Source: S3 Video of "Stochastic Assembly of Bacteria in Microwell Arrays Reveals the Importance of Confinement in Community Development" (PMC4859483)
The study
The authors etch arrays of tiny wells into silicon, seed them with bacteria through a peel-off parylene mask, seal them with an agar-coated coverslip carrying growth medium, and follow the population in each well by fluorescence. Well diameter and seeding level are varied.

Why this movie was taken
It is the 20 μm diameter case in a set of incubations using different well sizes. The bacteria are Pseudomonas aeruginosa PA-01 expressing GFP, seeded from a log-phase culture (OD600 0.25) into BSA-coated wells, nominally 20 μm deep, and covered with LB agar at 30°C. Single panel: a 4 × 4 group of round wells, seen by time-lapse epifluorescence with a 10× objective. The colours are false colours for GFP signal intensity, which the authors use as a readout of the amount of cells; blue appears to be low and red high, but no colour key is shown. One image per hour for 10 hours, with the time printed at lower left. No scale bar; each well is 20 μm across.

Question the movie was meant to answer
What happens to the bacterial population in each 20 μm well over time, and how similar are the wells to one another?

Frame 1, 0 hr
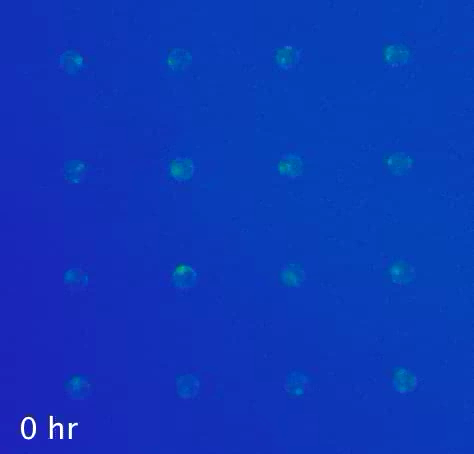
Each well is a tiny closed habitat holding a small founder population of *Pseudomonas aeruginosa*, rods a micrometre or two long, driven by a polar flagellum and able to attach to surfaces. Silicon walls and floor block exchange, so nutrients and most oxygen must diffuse in from the LB agar lid, which should also confine the cells. The BSA coating probably limits early attachment. GFP reports roughly how many cells are present, but its chromophore needs oxygen to mature, so crowded, oxygen-poor cells could be under-reported. The experiment asks whether small inocula, which differ by chance, grow into similar populations or diverge once growth, crowding and movement act on them.

At 0 hr the populations are sparse: all 16 wells give a weak signal above the surrounding silicon, with no sign of growth between them. Within wells the signal is patchy, often with one or two brighter spots near an edge, which are probably single cells or small clusters, though the 10× objective does not resolve them and some of the faint disc may come from the well itself. Founder load already seems uneven; one well in the third row has a strong rim focus while others are barely visible. The background is dimmer toward the left, so small differences between columns are not reliable.

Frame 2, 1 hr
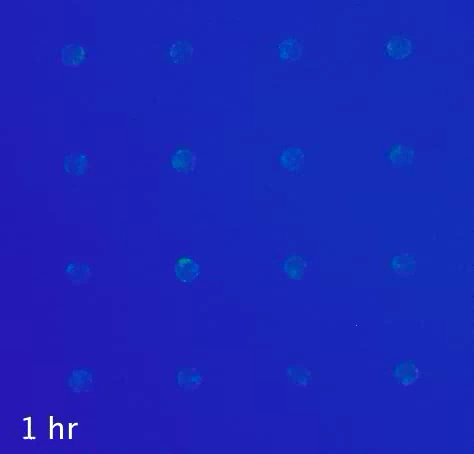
The founder populations have not visibly expanded in the first hour, which fits a lag phase. At 30°C, unhindered log-phase *P. aeruginosa* might be expected to divide about once or more in this time, yet no well brightens clearly. The cells are probably still recovering from seeding and sealing and adjusting to the fresh medium, although a single doubling of so few cells could go undetected. The wells actually look fainter, but the cell-free silicon between them dims too, so this is mostly a falling background, perhaps fading medium autofluorescence or a focus or exposure change, and is not evidence of cell death.

Within wells, the third-row well with the strong rim focus keeps it in the same place, suggesting a settled or attached cluster. Elsewhere the pattern shifts: in the bottom row one well loses its spot near the lower edge, and its neighbour shows a new one near a side wall. Swimming or drifting cells could explain this, but hourly images cannot track them.

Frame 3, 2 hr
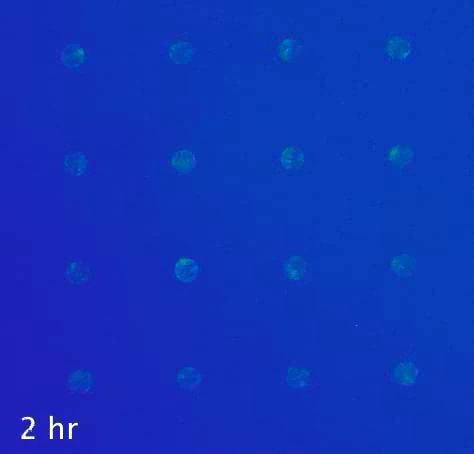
The populations are still in lag: GFP in the wells, measured against the silicon around them, is on average the same at 2 hr as at 0 and 1 hr, so any growth is too small to see. The third-row well with the strong rim focus remains the brightest and holds its focus at the same edge, as a settled or attached cluster would, but it does not brighten; the focus is weaker than at 0 hr and the rest of the disc is about level, which would suit a few cells loosening from the cluster or a small focus change. Wells look brighter than an hour ago mainly because the cell-free silicon has brightened too, slightly more toward the right. Because the background has rebounded, steady fading of medium autofluorescence now looks a less likely cause of the earlier dimming than illumination, focus or exposure.

In the bottom row, the second well loses the side-wall spot that appeared last hour, which suits loosely held or swimming cells better than a fixed colony. All wells remain sparse, and no well has clearly outgrown the rest beyond its initial lead.

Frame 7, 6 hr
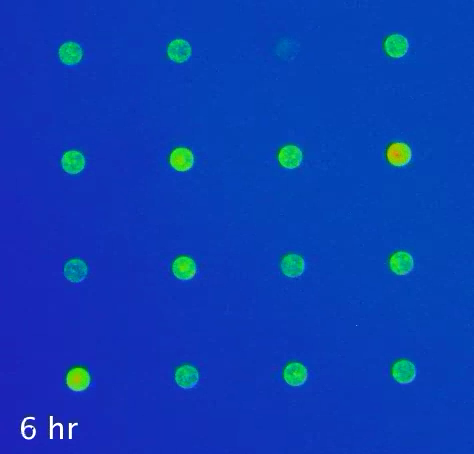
Fifteen of the 16 populations have left lag and multiplied, and they did so late: GFP stays at or slightly below its starting level through 4 hr, rises clearly at 5 hr and rises far above a nearly steady background by 6 hr, when cells fill each well from wall to wall. The two hours of visible rise allow several divisions, some hidden below detection earlier, though more GFP per cell may add to the signal. The silicon between wells stays dark, so growth remains confined.

The populations have also diverged. The fourth well of row two and the first of the bottom row lead from 5 hr, and by 6 hr their GFP peaks centrally, probably where cells are packed or layered most deeply. The row-two leader had been unremarkable through 2 hr, whereas the two wells that began brightest, in rows two and three, now rank third and fourth. Visible starting signal therefore predicted the order only loosely; differences in viable founders, lag or oxygen supply could explain the rest.

The third well of the top row instead fades gradually from 2 hr and misses the rise, leaving a faint, diffuse disc at a little over half its 0 hr signal. Some of its cells may have died, lysed or escaped, or very few viable founders may still be in lag. That residual disc could partly be medium or the well itself, so the faint early discs need not have been all bacteria.

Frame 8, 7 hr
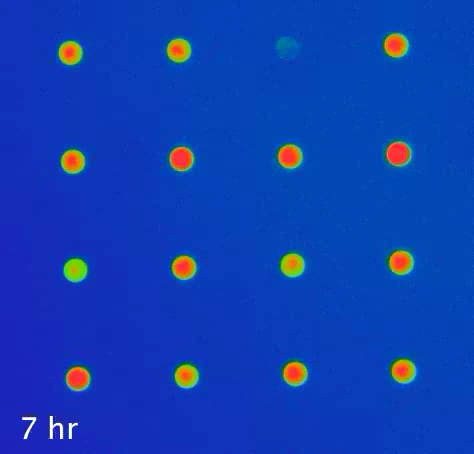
Fifteen populations are still growing fast: GFP rises steeply in every one within the hour while the silicon between them stays nearly unchanged, so nutrients and oxygen through the agar evidently still support growth. The order is largely kept. The two leaders at 6 hr stay among the brightest, and the first and third wells of row three still trail, now looking much like the leaders did an hour ago. A lag of about an hour could come from a few-fold difference in viable founders or a slightly later start. The leaders may be at the top of the colour scale, so any convergence could be partly artificial.

The patchy discs have become smooth and centre-peaked, probably as cells fill the depth of the well and their light overlaps. A radial oxygen gradient is less likely, since the lid supplies the whole opening.

The third top-row well regains a faint, patchy signal, so complete death or escape now looks less likely; a few survivors may be regrowing late.

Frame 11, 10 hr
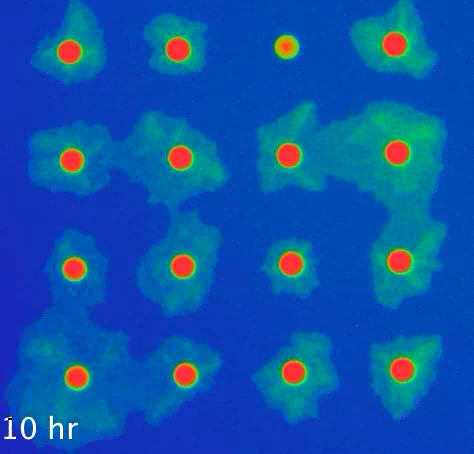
The populations outgrow their wells in order of their head start. At 8 hr nearly all 15 reach the top of the colour scale yet are still essentially confined; by 9 hr clear sheets spread into the gap between agar and silicon from the three wells that led at 6 hr, with a first fringe at the fourth; by 10 hr all 15 have escaped, so the lid did not confine them as first expected. The sheets are far dimmer than the 20 μm deep wells, suggesting one or a few cell layers. Their sharp, lobed edges argue against GFP diffusing from lysed cells. Fronts typically advance about 20 μm in the last hour, too slow for free swimming; growth pressure, perhaps helped by type IV pilus twitching, which expands *P. aeruginosa* biofilms between solid medium and glass (PMC4355966), fits better. Uneven lid contact could also shape the lobes.

The two 6 hr leaders have the largest sheets and a row-three laggard the smallest of the 15, while several neighbours have merged, ending their isolation. The third top-row population brightens every hour and is still confined; no sheet has touched it, so survivors inside probably regrew, and it now stands roughly where the slower wells stood at 7 hr, a delay of about three hours. The other wells look alike, but probably because the colour scale is saturated.

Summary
Each well holds a small founder population of *P. aeruginosa* that multiplies on nutrients and oxygen diffusing from the agar lid, with GFP reporting roughly how much biomass is present. Through 4 hr the wells stayed sparse and patchy with no detectable rise above background, consistent with lag, although a doubling of so few cells could be hidden. GFP rose clearly at 5 hr, and by 6 hr 15 of 16 populations had filled their wells from wall to wall but differed in signal. By 7 hr all 15 had risen steeply in the same order, while the third top-row population had faded to a weak disc by 6 hr and was only beginning to recover. At 8 hr nearly all 15 were at the top of the colour scale and still essentially confined. Clear sheets then escaped between agar and silicon, by 9 hr from the 6 hr leaders and by 10 hr from all 15, several merging. The delayed population regrew but stayed confined. Confinement therefore lasted while wells filled and failed afterwards, probably through growth pressure, surface motility or both.

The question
The movie answers partly. Populations start sparse (0 to 4 hr), grow strongly (5 to 7 hr) and then outgrow their wells (9 to 10 hr). Fifteen of 16 follow this course, but offset in time: the slowest of them trail the leaders by about an hour, and one outlier trails most wells by about three. Similarity in final yield cannot be judged, because wells reach the top of the colour scale from about 8 hr and escaped cells lie outside them. Merged sheets also end the wells' independence. The 6 and 7 hr frames compare wells best; cell numbers and growth rates are not resolved, and escape is timed only to the hour.

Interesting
1. Escape follows the head start closely: the three 6 hr leaders show clear sheets first, sheet area at 10 hr still follows the 6 hr order, and the delayed well has none. Escape may require a full well, with pressure lifting the lid or cells twitching outward. The link is sure, the mechanism uncertain. Compare *pilA* and *fliC* mutants, imaging every few minutes with varied lid contact.

2. Starting signal predicted the order only loosely: the two brightest founder wells were fourth and third at 6 hr, but an unremarkable one led, and an ordinary-looking top-row well faded before regrowing. No sheet had reached it, so survivors probably regrew. In *P. fluorescens* droplets, smaller inocula had longer and more variable lags (PMC10117806), so few viable founders could explain it; I am moderately sure of the pattern, not the cause. Count founders at high magnification with a viability stain, then track divisions.

3. Sheets have angular lobes, uneven brightness and narrow bridges between neighbours. Liquid films or uneven agar contact may guide spreading, or cells may follow one another; trail-following along furrows in the medium is known for twitching *P. aeruginosa* (PMC5253354), but here it is speculative. Image the gap with fluorescent dye, and seed neighbouring wells with two differently labelled strains to see whether they mix.

